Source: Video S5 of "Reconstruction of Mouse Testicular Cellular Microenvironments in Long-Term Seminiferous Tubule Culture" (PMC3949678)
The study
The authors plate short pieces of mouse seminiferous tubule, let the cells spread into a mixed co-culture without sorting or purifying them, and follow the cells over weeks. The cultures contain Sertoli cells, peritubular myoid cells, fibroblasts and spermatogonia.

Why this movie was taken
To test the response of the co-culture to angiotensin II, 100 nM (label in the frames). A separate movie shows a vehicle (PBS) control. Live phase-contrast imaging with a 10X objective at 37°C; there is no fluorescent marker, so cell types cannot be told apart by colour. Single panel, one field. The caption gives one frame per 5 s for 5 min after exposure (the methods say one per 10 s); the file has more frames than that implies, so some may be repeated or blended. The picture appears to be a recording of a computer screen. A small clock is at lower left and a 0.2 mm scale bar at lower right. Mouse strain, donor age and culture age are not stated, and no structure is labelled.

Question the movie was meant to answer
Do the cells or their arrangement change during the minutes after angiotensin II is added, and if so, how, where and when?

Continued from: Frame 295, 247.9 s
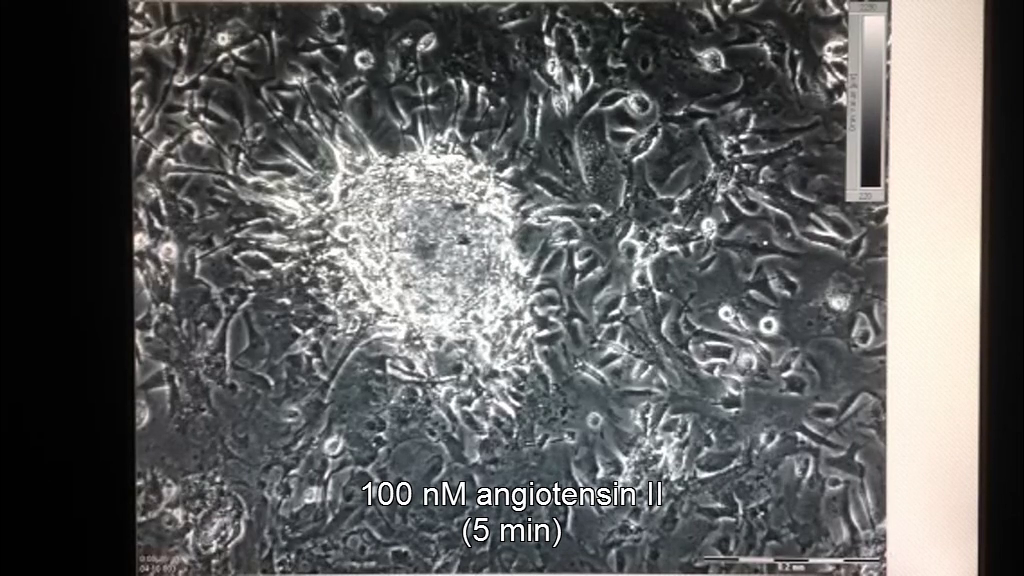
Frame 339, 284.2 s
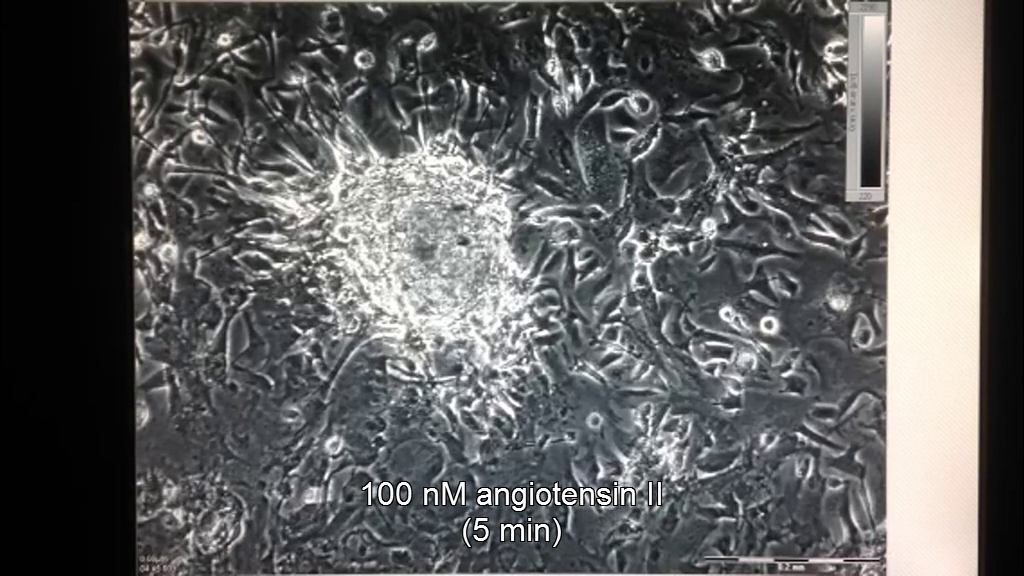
The mound is still tightening on the side facing the large granular cell, but more slowly. Over about 36 s its rim draws in by another 2 to 3 µm, and the dark gap beside it becomes slightly wider and cleaner. The neighbouring spindle cells hold their places and the mound's two dark central spots move by only 1 to 2 µm, so the rim is retracting from its neighbours rather than the field drifting. Nothing springs back, which suggests that the new position is either under sustained actomyosin tension or has been stabilised by adhesions. A decaying speed of this kind is what a contractile tissue would show as it takes up slack after a release.

The opposite rim keeps its stretched radial attachments, and the oblique strap persists, with no culture-wide shortening. The two bright round cells remain round and in place, one of them still joined to the slender spread cell beside it, so no flow disturbs the field.

Near five minutes, the response is therefore slow, local and staggered. That suits partial contraction against uneven anchorage, but attributing it to angiotensin II, and to myoid cells, still requires matched controls and cell markers.

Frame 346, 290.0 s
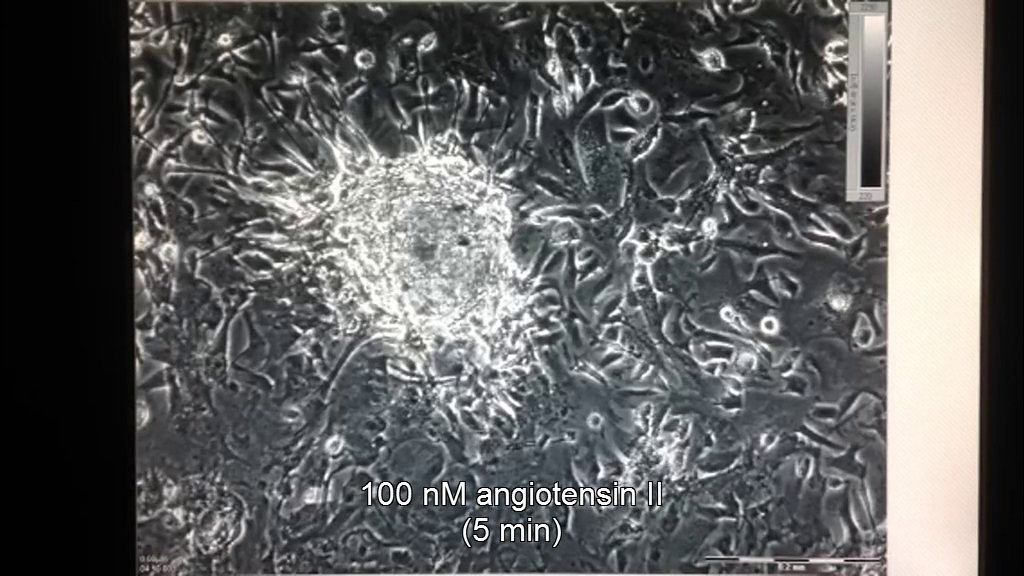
The culture holds its tightened arrangement over this last step, about one new exposure by its own clock. The mound's rim facing the large granular cell stays where it had retracted to, the dark gap beside it neither widens nor closes, and the radial spindle cells on the opposite side remain attached. Slight differences in the mound's grain and in the tissue just below it share no direction, so they do not show further bunching.

At the slow rate of the preceding interval, the rim would have moved well under 1 µm, so contraction may be continuing unseen. The lack of recoil shows only that no attachment suddenly failed; sustained actomyosin tension and adhesions settled around the new shape remain equally possible.

The two bright round cells are unchanged in shape and place. The one that had drifted in early on has now stayed beside its neighbour for more than four minutes, so it has probably caught on the surface or on a cell, although its identity and the strength of its attachment are still unknown.

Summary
In intact testis, myoid cells squeeze the tubule, and angiotensin II has been reported to contract cultured myoid cells (study cited in PMC7840184). This culture asks whether spread testicular cells still do so. A mound about 0.25 mm across is anchored by radial spindle cells. From the first seconds its spindle-rich rim creeps inward, by about 2 to 3 µm before 41 s and more slowly to 83 s, while its anchors stay attached; early on, fluid also carries a loose round cell to a neighbour. Spread cells then contract in separate groups: one near the large granular cell between about 90 and 119 s, a granular cluster some 200 µm from the mound by 155 s, and one flattened cell that folds into a bright knot by 190 s. The mound is nearly still from 155 to about 215 s (the 211.5 s frame). By 248 s the rim facing the granular cell has retracted about 8 µm and opened a gap that persists at 290 s. The whole fits slow, staggered actomyosin shortening against uneven anchorage, without visible recoil; calcium, force and cell identity are not seen.

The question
Yes for change, only partly for cause. Compared with 5.0 s, the 41.3 and 82.7 s frames show the spindle-rich rim drawn in; compared with 82.7 s, the 190.0 s frame shows spread cells gathered into compact strands and knots around smooth areas; compared with 211.5 s, the 247.9 and 290.0 s frames show the opposite rim retracted. The whole field drifts by about 3 µm over the movie, but these movements remain after that is subtracted, and many cells stay put, so there is no culture-wide squeeze. In the separate PBS movie, clocked from about 2:10 to 4:55, the rims of two mounds move no more than 1 to 2 µm, and far fewer places shift by over 3 µm (about 3% against 13% over similar minutes), though a few flattened cells rearrange there too. This favours a response to angiotensin II, but it is one field each, from different cultures, with no frames before exposure and no vehicle record of the first two minutes. The contracting cell type is not identified.

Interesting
1. The mound tightens in two episodes: a slow, fading creep on one side from the start, then a retraction several times faster on the other about three and a half minutes later. The timing is fairly certain, the cause is not. Adhesions may have yielded late under load, or cells there may respond later. Traction-force and calcium imaging, with AT1 or Rho-kinase blockers, would separate these.

2. Spread cells well outside the mound contract group by group, tens of seconds apart, so contractile cells are probably not confined to it. I am confident of the gathering, less so that each case is active shortening rather than passive retraction, since a few cells rearrange in PBS. Live actin imaging, then staining for smooth-muscle actin and a fibroblast marker at the same positions, would test this.

3. Some round cells attach weakly: one was swept about 80 µm before 41.3 s and then stayed put. It could be a germ cell, a dividing cell or a dying one. Transport by fluid is likely; identity is unknown. A gentle-flow assay with germ-cell and viability stains would identify such cells.

